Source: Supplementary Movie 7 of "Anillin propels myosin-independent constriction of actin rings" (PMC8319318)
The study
The authors mix purified proteins in a flow channel, with no cells, to examine how anillin, a non-motor protein that crosslinks actin filaments and is enriched in the cytokinetic ring, affects actin filaments and bundles.

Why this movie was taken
It belongs to the experiments combining anillin with actin disassembly. Rabbit muscle actin filaments of two kinds are mixed: short ones stabilised with phalloidin, and non-stabilised ones. The solution contains 12 nM human anillin-GFP, 80–200 nM latrunculin A to promote disassembly of the non-stabilised filaments, and methylcellulose to keep filaments near the coverslip. No filament is fixed to the glass. TIRF microscopy, one panel, colour overlay. The text describes stabilised filaments labelled with Atto647 and non-stabilised ones with rhodamine. The movie has no colour key; magenta is probably the short stabilised filament and cyan the longer non-stabilised one, but this is not certain. The clock runs from 00:00 to 30:00 (apparently min:s), about 30 s per frame. Scale bar 4 µm.

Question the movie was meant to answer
With anillin present, what happens over time to the length of the non-stabilised filament and to the position of the stabilised filament on it?

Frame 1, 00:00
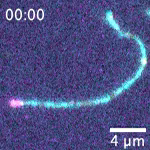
Two actin filaments and a crosslinker make up this minimal system, with no myosin and no ATP-driven motor that could pull. The long filament, about 23 µm along its curve, is presumably the non-stabilised one; the short filament at its tip, roughly 1.5 µm, is presumably the phalloidin-stabilised one. Non-stabilised actin loses subunits from its ends, and latrunculin A sequesters the released monomers so they cannot be added back. Phalloidin locks subunits together, so the short filament should keep its length.

A third signal, probably anillin-GFP, can be told apart in the overlay. It coats the long filament evenly, including stretches where the actin label is dim, and is about 2.7 times stronger along the stabilised filament. Anillin prefers actin bundles to single filaments in other assays (PMC12402178), so this enrichment probably marks the bridged overlap, which then spans most of the stabilised filament. Overexposure there hides exactly how far the long filament extends beneath it.

The experiment asks whether, as the long filament's end recedes, the short one is left behind, lost, or carried along because anillin favours keeping the overlap.

The long filament is continuous and smoothly bent, as expected for a semiflexible polymer confined near the glass but not fixed to it. Its patchy brightness is probably uneven labelling. The spot on the bend is rich in the third signal, so it is probably an anillin cluster, possibly with a stabilised fragment. One frame cannot yet show shortening or sliding.

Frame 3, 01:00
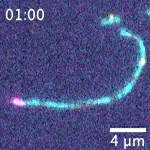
The long filament loses about 2.5 µm in a single step: by 00:30 a piece has separated from the end opposite the stabilised filament. This is probably breakage, since end-by-end subunit loss would erode the tip rather than release an intact segment. The split lies where the filament was sharply bent, so bending strain or light damage may have contributed. A second filament joined end to end through anillin, and now released, would look similar. By 01:00 the piece has swung to a new orientation while staying nearby, consistent with free diffusion near the glass under methylcellulose.

The main filament, now roughly 20 µm, stays continuous, and its mixed-signal spot holds its place on the bend, suggesting it is bound there. The stabilised filament remains at the other tip. Its shift of about 0.3 µm goes along with small bending movements of the whole filament, so it does not yet show sliding. Nor is shortening at that tip clear.

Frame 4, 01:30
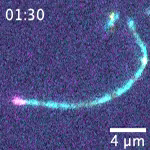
The long filament's free arm, at the end where the piece came away, swings outward by nearly 2 µm and straightens, while its length along the curve stays near 20 µm. So the tip has moved by bending, with no measurable loss of subunits in these 30 s. Thermal motion is enough to explain this in an unanchored semiflexible polymer. Release of bending strain after the piece detached may have added to it, though one swing cannot separate the two.

The detached piece, still about 2 µm long, rotates independently of that arm, which confirms they are no longer joined. It carries its own mixed-signal spot as it turns, so that spot is probably bound to it. The spot on the main filament likewise keeps its place, about 5 µm from the free tip.

The stabilised filament stays at the opposite tip with no clear change in overlap, so neither sliding nor shortening there is evident yet.

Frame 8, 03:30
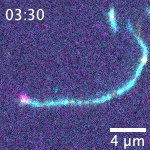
The long filament is now shortening at the end that carries the stabilised filament, and the stabilised filament moves inward with it. Measured along the filament from the dim gap in its labelling, the stabilised filament's outer end moves in by 0.9 µm, from about 11.4 to 10.5 µm, and the anillin-rich zone moves in by nearly the same amount. Its inner edge also advances, by about 0.5 µm, so the whole filament travels rather than merely tilting. The gap and the bend spot keep their spacing, so bending slack does not explain the loss. At about 0.4 µm/min, this is roughly 2–3 subunits per second, somewhat below the 3–10 reported for aged barbed ends of bare actin (PMC10692737).

Anillin bridges that break at the vanishing end and re-form further in would keep the overlap while actin leaves; this mechanism is a guess from the coupled movement. The stabilised filament also tilts relative to the long one.

The detached piece turns repeatedly about its mixed-signal spot, which stays in one place. That corrects the earlier picture of free diffusion with a carried spot: the piece is probably tethered there, perhaps by nonspecific sticking. The spot on the main filament also stays put while the free arm swings in and back out, suggesting a second pinning point. The arm's tip is dimmer in the actin label, but its anillin coat still reaches about 4.5 µm beyond the spot, so it has not lost length.

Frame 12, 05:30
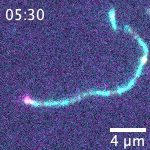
The long filament keeps losing actin at the end carrying the stabilised filament while its middle bends. The tip-to-dim-gap stretch shortens by another 0.35–0.5 µm, to about 10.2 µm, and the anillin-rich zone shifts inward with the stabilised filament. Since the gap stays about 5 µm from the bend spot, the filament is not being reeled through that pinning point: the actin is disappearing at the tip. A brightly labelled stretch that lay just inside the stabilised filament is now being covered by it, as expected if the stabilised filament advances over the lattice as the end recedes.

Between 05:00 and 05:30 the middle buckles into a shallow S, which is thermal bending and does not change the spacing of the landmarks. Because these dim and bright stretches move with the filament, and the anillin coat is even across them, the patchiness is uneven labelling rather than height fluctuation.

The overlap itself does not clearly grow. The anillin-rich zone stays about 1.2 µm long, so anillin bridges seem to be replaced further in as they are lost at the end, although no single bridge can be seen.

The free arm swings out and back with its tip still about 4.5 µm beyond the spot, so the opposite end is not measurably disassembling. The detached piece keeps pivoting about its tether.

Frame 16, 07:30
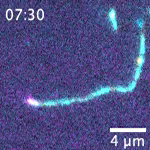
The stabilised filament goes on tracking the shrinking end of the long filament. Both edges of the stabilised filament move inward by 0.2–0.4 µm relative to the dim gap, the anillin-rich zone moves by about 0.25 µm, and the tip-to-gap stretch falls to about 10 µm. That is slower than the movement between 01:30 and 03:30, at roughly 0.1–0.2 µm/min. The anillin-rich zone stays about 1.2 µm long, so the overlap is carried along the filament rather than clearly lengthened. Its lying more in line with the long filament probably reflects swivelling, which changes how the overlap looks without needing new bridges.

The free arm keeps its length of 4.2–4.5 µm, so actin loss remains confined to the end bearing the stabilised filament. The two ends have opposite polarity, which could explain the difference, but polarity is not marked here.

Between 07:00 and 07:30 the smooth bend sharpens into a kink and the bend spot jumps about 0.6 µm, so that pinning is loose or has let go, not rigid as earlier notes implied. The swinging arm separates into two signals because the channels are exposed sequentially; the second is probably anillin coating the filament.

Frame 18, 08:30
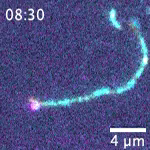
The long filament relaxes its kink while its other end continues to lose actin slowly. The sharp bend persists at 08:00, then opens by 08:30 into a smooth arc that spreads the bending strain along the filament. The bound spot moves outward with it by about 0.6 µm, which supports loose or intermittent attachment there. Relative to the dim gap, the stabilised filament's outer end and the anillin-rich zone are each about 0.3 µm further in, in line with the slow recession since 05:30, though one minute is near the error of the measurement. The free arm stays at about 4.5 µm; its dim, split tip fits rapid swinging.

The stabilised filament stays attached but reorients. At 08:00 it lies more in line with the long filament; by 08:30 it is compact, with its signals displaced sideways from each other and its anillin signal doubled. It is probably pivoting on an anillin-bridged contact between sequential exposures. Such freedom to swivel while keeping hold suggests that many weak, exchanging bridges join the two filaments, though the bridges themselves are not resolved.

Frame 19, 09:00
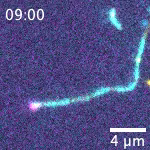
The long filament is redistributing its bend again, with no measurable loss of actin. The smooth arc of 08:30 has tightened into a corner of roughly 75° about 3 µm from the bound spot, while the stretch beyond it has straightened and swung outward. Such a tight bend is costly for an actin filament, so transient sticking, drag or a locally weak segment may contribute alongside thermal motion.

The bound spot moves back inward by about 0.8 µm but keeps its position along the filament: about 14.5 µm from the stabilised tip and 5 µm from the dim gap. This third displacement suggests that the spot travels with the filament, held by a long tether at most, rather than pinning it. The free arm now runs out of view, so its length cannot be judged.

The stabilised filament realigns with the long one, its mixed signal again lying along the contact. Its outer end hardly moves, favouring pivoting on anillin-bridged contacts over sustained sliding.

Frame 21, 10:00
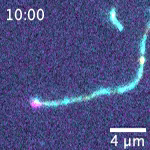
The long filament spreads its sharp corner back into a smooth arc, and its tip recedes by about another 0.25 µm with the stabilised filament attached. The stabilised filament's outer end, the anillin-rich zone and the last labelled actin all lie 0.25–0.3 µm nearer the dim gap than at 09:00, leaving about 9.4 µm. One minute is close to the error, but this continues the loss of roughly 0.2 µm/min seen since 06:00.

Most of the corner's opening happens by 09:30. Such quick relaxation makes a permanent structural kink unlikely and fits thermal bending with drag or brief sticking. The bound spot moves outward about 0.4 µm in two small steps. It keeps its distance from the dim gap, so it still appears to travel with the filament.

The free arm has a second weakly labelled stretch about 3 µm beyond the spot, with signal resuming past it at 10:00 and an anillin coat running through it. Fading there should therefore not be read as a receding end.

The stabilised filament's signal switches from one side of the mixed signal to the other between 09:30 and 10:00. It is probably swivelling on a flexible anillin-bridged contact, though movement between sequential exposures could contribute.

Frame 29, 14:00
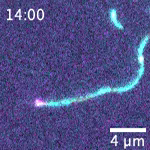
The long filament's loss of actin is slowing at the end carrying the stabilised filament. That filament creeps inward by 0.3–0.4 µm in small, uneven steps, mostly before 11:30, while the dim gap and bound spot keep their spacing. The average is about 0.1 µm/min, against roughly 0.2 µm/min over the first ten minutes. The stretch of long filament about 14 µm from the spot, brightly labelled at the start and clear of the stabilised filament then, has lost most of its label. Label elsewhere has dropped much less, so this is removal of actin rather than bleaching.

Subunit loss at this pace is plausible for latrunculin-treated actin. In other single-filament experiments, more and more filaments pause in depolymerisation over about ten minutes (PMC3181223), and a similar arrest may be starting here. The stabilised filament stays at the receding end instead of being lost, as expected if anillin bridges keep re-forming to preserve the overlap. Pivoting may add to individual steps, since its signals keep shifting relative to one another.

The free arm leaves the view, so its length is unknown. The detached piece has largely stopped turning, perhaps through a second contact with the glass.

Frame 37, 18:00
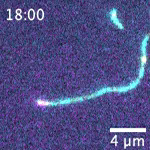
The end of the long filament that carries the stabilised filament shows little net actin loss over these four minutes. The stabilised filament's outer end creeps inward by only about 0.2 µm, but the dim gap shifts by a similar amount in the same direction, so the stretch between them stays near 8.9 µm. At the 0.1 µm/min suggested in the 14:00 note, it should have lost about 0.4 µm, so that rate was not sustained. Shortening is slow or intermittent, and some of the earlier change may have been pivoting.

The stabilised filament swivels again. It is compact and slightly off-axis at 14:30–15:30, then lies along the long filament, so that by 18:00 mixed signal covers most of it. Anillin bridging a longer overlap would fit, but realignment alone could look the same.

The bound spot moves outward about 0.3 µm by 14:30, then barely moves, as the stretch leading to it straightens. The detached piece also remains still, supporting a second contact with the glass.

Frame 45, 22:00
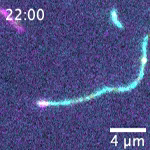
The stabilised filament stays bound at the long filament's tip, with little net sliding or disassembly in these four minutes. It swivels off-axis at 18:30–19:30, then lies along the long filament again from 20:00, with mixed signal over most of it. The fuller overlap at 18:00 was therefore interrupted, and alignment still cannot be told from added anillin bridging. Its outer end creeps inward by 0.1–0.2 µm at most, while the dim gap and bound spot stay put, so the stretch from tip to gap remains near 8.8 µm. Any subunit loss here is at the limit of detection.

The free arm briefly swings into view at 20:30, with signal resuming beyond its weakly labelled stretch, so it has not receded to that point.

A different filament, probably a stabilised one at least 3.5 µm long, enters by 21:30 and reorients strongly within 30 s. Such mobility fits free diffusion near the glass, and by contrast supports real attachment of the short filament, presumably through anillin.

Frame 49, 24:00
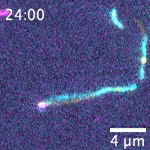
The long filament breaks at its bend between 22:00 and 22:30, leaving a stretch of about 11 µm that carries the stabilised filament and a separate piece that carries the bound spot. A roughly 1 µm gap persists through 24:00. Such abrupt loss of continuity points to severing rather than erosion from the tip. The break lies near the 09:00 corner, so bending strain or light damage probably contributed. The new ends straighten, which may account for the gap, but subunit loss there is also possible, as the gap fluctuates rather than widening steadily.

The severed piece stays beside the spot instead of diffusing off, so the spot is probably a loose glass attachment after all, contrary to my 09:00 reading.

The stabilised filament stays at its tip without clear sliding. At 24:00 that end swings between sequential exposures, separating a faint parallel signal that may be anillin coating the filament.

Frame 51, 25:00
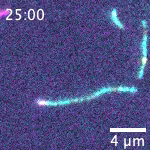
The stabilised filament stays bound at the long filament's tip without measurable sliding, and that tip settles after its swing at 24:00. The faint parallel signal closes in by 24:30 and merges by 25:00, as expected if one moving filament was caught at different positions in sequential exposures. The stabilised filament again lies in line, with its outer end within about 0.1 µm of before, so anillin bridging probably persists through these swings.

The break shows no clear actin loss. The stretch carrying the stabilised filament stays about 11 µm long, and the severed piece still extends about 2 µm from its spot. The gap grows to roughly 1.4 µm mainly because the two new ends bend apart.

A faint signal, possibly anillin, fills the weakly labelled stretch of the free arm, and long-filament signal resumes beyond it. Actin probably continues through that stretch, whereas the break shows no such bridging signal, which supports real severing.

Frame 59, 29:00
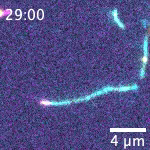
The long filament resumes losing actin at the end carrying the stabilised filament, which again follows that end inward. Little changes until 27:00–27:30. Then the stabilised filament's outer end, the anillin-rich zone and the last labelled actin all move toward the dim gap, by 0.3–0.6 µm over the interval, leaving about 8.5 µm. The loss after 27:30, near 0.15 µm/min, approaches the pace of the first ten minutes, so the long standstill before it was a pause rather than the end of disassembly. The anillin-rich zone shifts at nearly constant length, as expected if anillin bridges re-form to keep the overlap.

The three signals agree, so subunit loss fits better than pivoting. Sliding of the stabilised filament over an intact tip would leave long-filament label exposed beyond it, and none appears.

The break ends show no measurable loss: the severed piece still reaches about 2 µm from its spot, and the gap returns to below 1 µm as the ends bend closer. Its earlier widening was therefore bending rather than disassembly.

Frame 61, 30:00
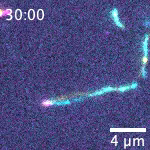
The stabilised filament ends the movie still bound at the long filament's tip, its outer end about 0.1–0.2 µm further in than at 29:00, as the renewed shortening continues. The tip-bearing stretch swings again: at 30:00 a faint parallel signal, probably anillin, separates from the long-filament signal and rejoins it near mid-length, as expected from sequential exposures at 24:00. It spans the dimmest stretch, so actin is probably continuous there.

Over the whole movie, the tip-to-dim-gap stretch has shortened from about 11.6 µm to 8.4 µm. Loss was fastest in the first ten minutes, almost stopped from about 15:00 to 27:00, and then resumed. The stabilised filament stayed at the end throughout, with anillin still two to three times denser on it than on the single filament. That fits anillin bridges re-forming as subunits leave, so overlap is retained without a motor, but the lack of an anillin-free comparison here leaves anillin's role unproven.

The break remains about 1 µm wide. A trace near noise points into it from the severed piece, but the anillin coat that runs through the weakly labelled stretches is missing across the break. Real severing therefore remains the better reading.

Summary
Without motors, a short, phalloidin-stabilised actin filament is carried about 3 µm along with the shrinking end of a longer filament under latrunculin. Label landmarks along the long filament keep their spacing while its tip recedes. The tip-to-dim-gap stretch falls from about 11.6 µm at 00:00 to 10.2 at 05:30, 9.4 at 10:00, 8.8 at 22:00 and 8.4 at 30:00.

A third signal, probably anillin-GFP, coats both filaments and stays two to three times denser along the stabilised filament than on the single long filament. This enriched zone, 1.2–1.5 µm long, moves inward with the end. In other assays anillin prefers actin bundles to single filaments (PMC12402178), so the zone probably marks a bridged overlap that is kept rather than lengthened. The stabilised filament swivels repeatedly but never leaves the tip, which fits anillin bridges breaking and re-forming.

The long filament also loses a piece by 00:30 and breaks at its bend by 22:30. Thermal bending dominates frame-to-frame motion. The small bound spot is probably an anillin cluster stuck loosely to the glass.

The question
The non-stabilised filament shortens at the end carrying the stabilised filament, by about 3 µm, and the stabilised filament travels about 3.2 µm inward with that end. Frames 00:00, 05:30, 10:00, 22:00 and 30:00 show this. The travel exceeds the stabilised filament's 1.5 µm length, so pivoting cannot explain it. A brightly labelled stretch of the long filament, clear of the stabilised filament at first, has lost its label by about 15:00. Sliding over an intact tip would have left that stretch exposed behind.

In a companion movie of the same experiment, the long filament's end first recedes up to a stabilised filament lying about 1 µm inside it, which then moves inward with the end.

The movie answers the question clearly for shortening and tip-tracking, assuming the filament identities are right. Overexposure at the tip leaves small changes in overlap unresolved, and without an anillin-free control it cannot prove anillin's role.

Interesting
1. Other ends seem stable. The free arm stays 4.2–4.7 µm whenever its end is in view from 00:30 to 25:00, the detached piece stays about 2.5 µm, and the ends at the later break barely recede. Opposite polarity could explain the free arm: early loss at the tip, roughly 1–3 subunits per second, is nearer published barbed-end rates of bare actin (3–10, PMC10692737) than the much slower pointed end. Glass contact or anillin could also protect ends. Moderately sure of the stability, unsure of the cause; test with polarity-marked filaments and varied anillin and surface passivation.

2. Shortening pauses. It runs at about 0.2 µm/min before 11:00, nearly stops from about 15:00 to 27:00, then resumes at about 0.15. Pauses appear over about ten minutes in other single-filament experiments without anillin (PMC3181223); light damage or the bridged overlap may also protect the end. Fairly sure of the pause, unsure of its cause; test by varying light dose and anillin, comparing ends with and without a bound filament.

3. Breaks occur where the filament bends (00:30, 22:30). Curvature or light may promote severing, and anillin might alter stiffness. Confident of severing, since both actin and anillin signals are lost across the second gap, less so that bending causes it. Test by mapping break sites against curvature in many uniformly labelled filaments, with and without anillin, at different light doses.

